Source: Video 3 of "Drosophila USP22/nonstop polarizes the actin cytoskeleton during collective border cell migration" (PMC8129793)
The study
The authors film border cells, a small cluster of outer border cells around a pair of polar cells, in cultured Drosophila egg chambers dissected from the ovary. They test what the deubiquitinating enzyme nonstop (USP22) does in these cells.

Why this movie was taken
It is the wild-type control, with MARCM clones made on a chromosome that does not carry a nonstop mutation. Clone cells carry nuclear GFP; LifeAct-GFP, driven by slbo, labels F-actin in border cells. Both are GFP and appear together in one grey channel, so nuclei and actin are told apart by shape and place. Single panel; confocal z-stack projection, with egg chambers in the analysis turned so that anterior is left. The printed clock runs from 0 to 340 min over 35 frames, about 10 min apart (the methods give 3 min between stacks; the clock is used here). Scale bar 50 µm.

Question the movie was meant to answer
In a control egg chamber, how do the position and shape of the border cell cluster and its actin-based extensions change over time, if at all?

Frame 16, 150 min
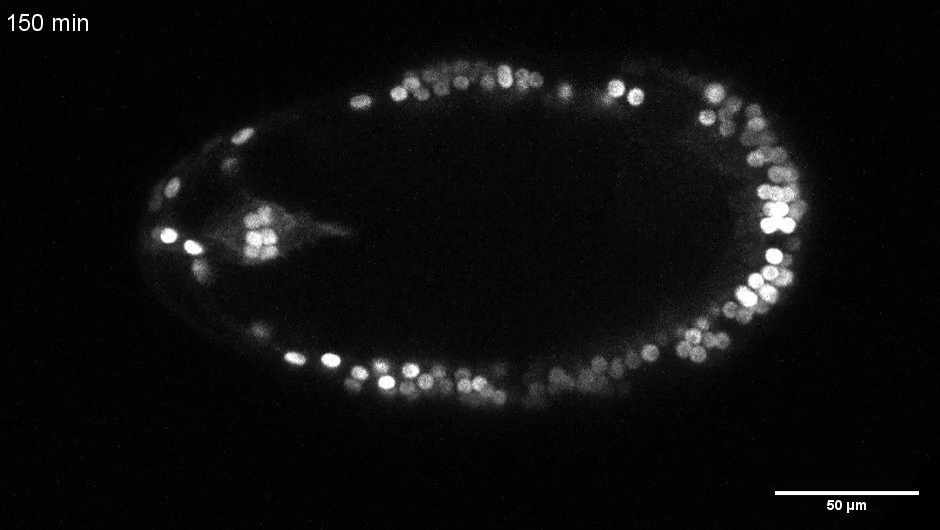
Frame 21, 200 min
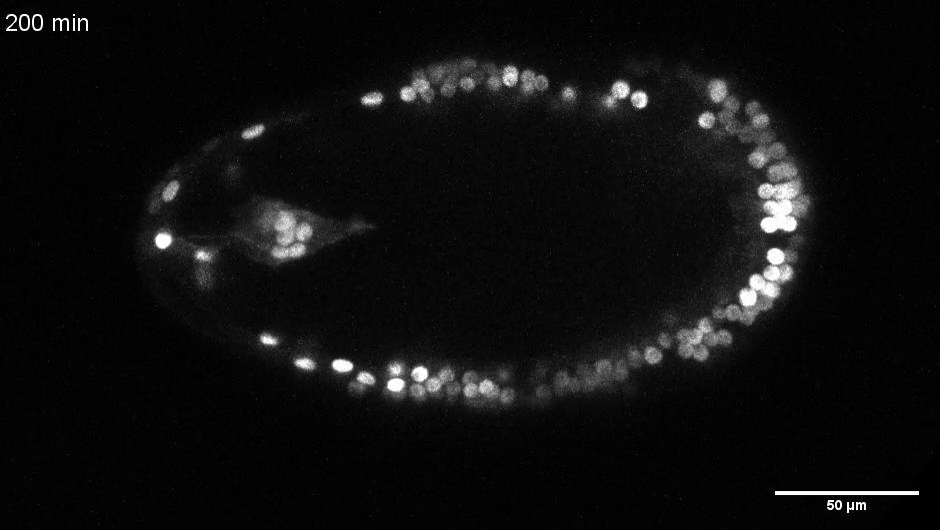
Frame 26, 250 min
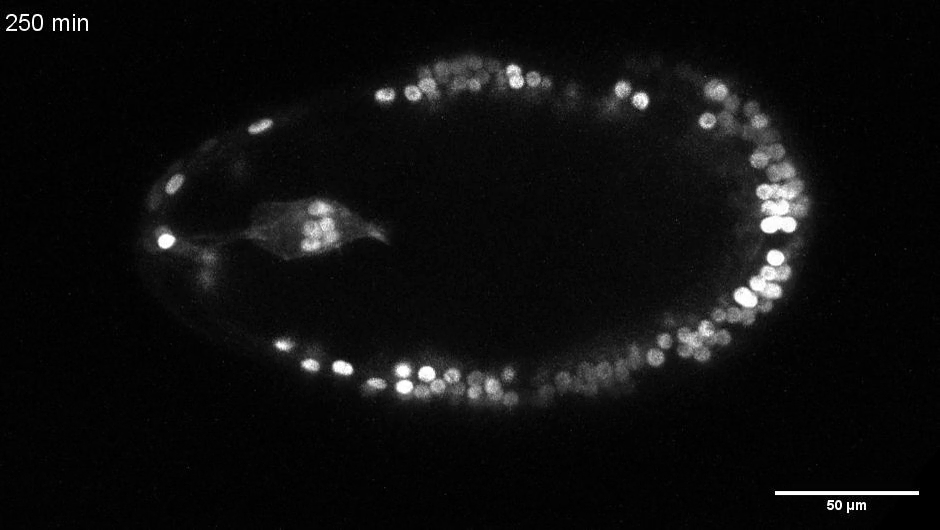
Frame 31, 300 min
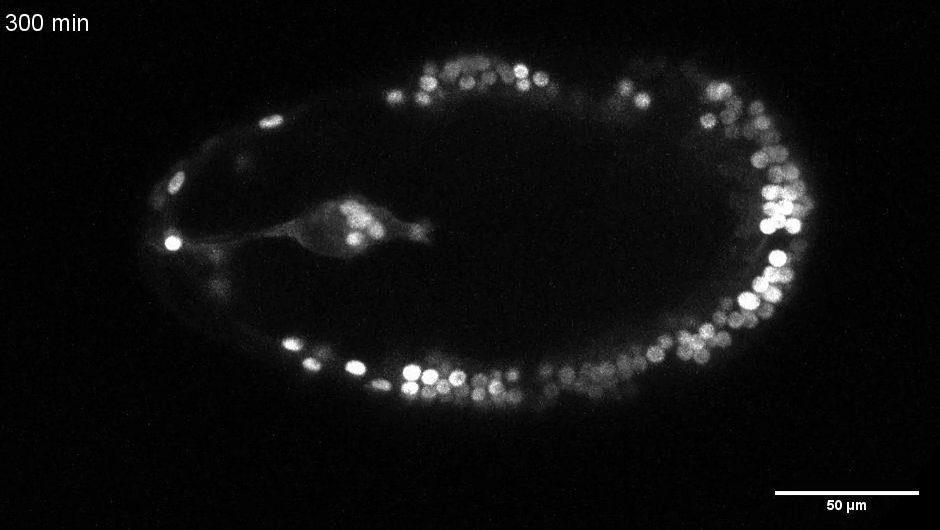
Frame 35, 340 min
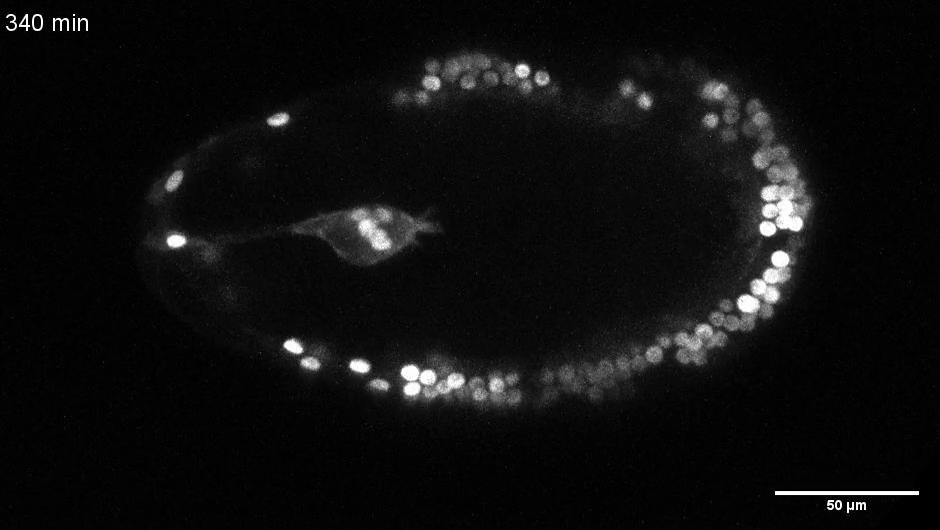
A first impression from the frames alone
A LifeAct-positive rear tether pays out to tens of micrometres while the cluster reaches its top speed. The frames show a thin strand from the cluster's rear toward the bright nucleus at the anterior pole. It is clear from about 180-200 min, lengthens to roughly 40 µm, gains a thick tapered base at 290-300 min, and is still faintly continuous at 340 min. Border cells are normally described as detaching before they migrate. Here the fastest travel (250-300 min) happens while the strand is still present and lengthening. Inference: the strand pays out under low load, as a membrane and actin tube fed from a trailing cell, rather than acting as a brake. The late slowdown coincides with the strand looking thinner and fainter, so a late rise in load is also possible.

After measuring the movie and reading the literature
Migrating border cells trail a long rear strand
In the one control fly egg chamber filmed this way, the migrating border cell cluster stays visibly linked to the front of the chamber by a thin strand that grows to roughly 45-50 micrometres while the cluster keeps advancing; what the strand does mechanically, and which cell owns it, is untested.

What cannot be tested comes first. Nothing here cuts the strand, reads force, separates cells by colour or gives depth, so the claim that it pays out at low load has no direct test. One chamber was measured, and the only other control movie detaches without a visible strand, although with a different label.

What is seen is firm. Border cells are usually described as leaving the anterior epithelium and then travelling free. In this chamber, bright clone nuclei near the cluster base part from it in the first 90 minutes. A thin GFP-positive strand then links the anterior region to the cluster rear, from about 170-180 min to the end. It is unbroken in projection in 18 of 18 frames; a planted gap of about 3 um would have been caught in all 18. The distance it spans grows from about 21-23 to 47-50 um, with a cone forming at the cluster late on.

The speed claim is softer. The cluster is fastest at 250-300 min, 0.28-0.31 um/min against about 0.20 before, but shuffling gives p = 0.23 by one measure and 0.04-0.06 by the other. Strand length and step speed are unrelated over 17 steps. In this cluster, then, no slowing with length was detected; a small drag could be missed.

Signal at one site on the strand is level from 220 to 320 min and lower in the last two frames. That mildly favours material being drawn in. Two overlapping processes remain possible, and the strand's owner is unknown.

Mutant movies do not help: one cluster detaches without a long strand and two never leave.

Fig. 4A of the source shows the strand but marks only the front protrusion; 32.3% of this movie's protrusions were scored as back. Fig. 3 shows no evident strand in fixed controls. My speed, 0.21 um/min, is half the paper's control mean, so this chamber may be slow or its clock or scale off.

The nearest paper, PMC9519887, already counts trailing cells in its definition of delamination and erased 'stretched cells that linked' clusters before analysis; PMC6718686 reports migrating but attached clusters after Misshapen loss. What is left as new is one measured control case. A count across control clusters and a laser cut would decide whether it matters.

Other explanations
1) Two processes (anterior cell arm and cluster tail) that touch or overlap in the 16-20 slice maximum projection: about 25%. For: the path bends near the second anterior nucleus, and anterior halo and cluster cone look like separate pieces late on. Against: no lateral gap of about 2-3 um or more in 18 of 18 frames. 2) Anterior epithelium or nurse cell background alone: about 3%. Against: the cluster end moves with the cluster and parallel paths above are dark. 3) Blur or compression artefact: about 2%. Against: persistent, above controls, stable background. Mechanics: 'low load' and 'late rise in load' cannot be separated; the late slowing spans 5 frames and overlaps dimming in only the last two.

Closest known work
Nearest: PMC9519887 (opened, keyword passages only, figures not seen). Live border cell delamination; delamination is defined as the whole cluster 'including trailing cells' having detached, and Methods state that 'stretched cells that linked border-cell clusters' were deleted before extension analysis. Same: stretched links at the cluster. Differs: passages read give no link length, duration or speed, and do not say in which genotypes; wild-type analysis covers the 30 min before detachment. Left as new: a measured strand of about 50 um lasting about 160 min in 1 control. PMC6718686 (opened, keyword passages): LifeAct-GFP; controls detach, msn-depleted clusters remain attached to follicle cells; plots the fraction that began migrating yet were still attached at stage 10, in controls and knockdown (control value not read). Same: migration while attached. Differs: a detachment defect, no strand kinetics. PMC7200163 (opened): cites rear Myosin II in detachment; cells left behind under Pp1 inhibition; no control tether in passages read. PMC5862898 (abstract only): carcinoma clusters with thin membrane tethers; different system.

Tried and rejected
Early centroid speeds (frames 1-8) and rear positions before frame 18 were unusable because anterior nuclei merged with the cluster. A background-plus-4-SD continuity score fell to 0.43 in frame 35; its background box brightened as the cluster passed (background SD rose from about 1.5 to 3-4.5), so it was replaced by parallel paths and planted gaps. The speed-peak claim was weakened by shuffling, and a link between length and speed was not found. Steady thinning at one site was looked for and not found before about 330 min, but the last two frames do dim.

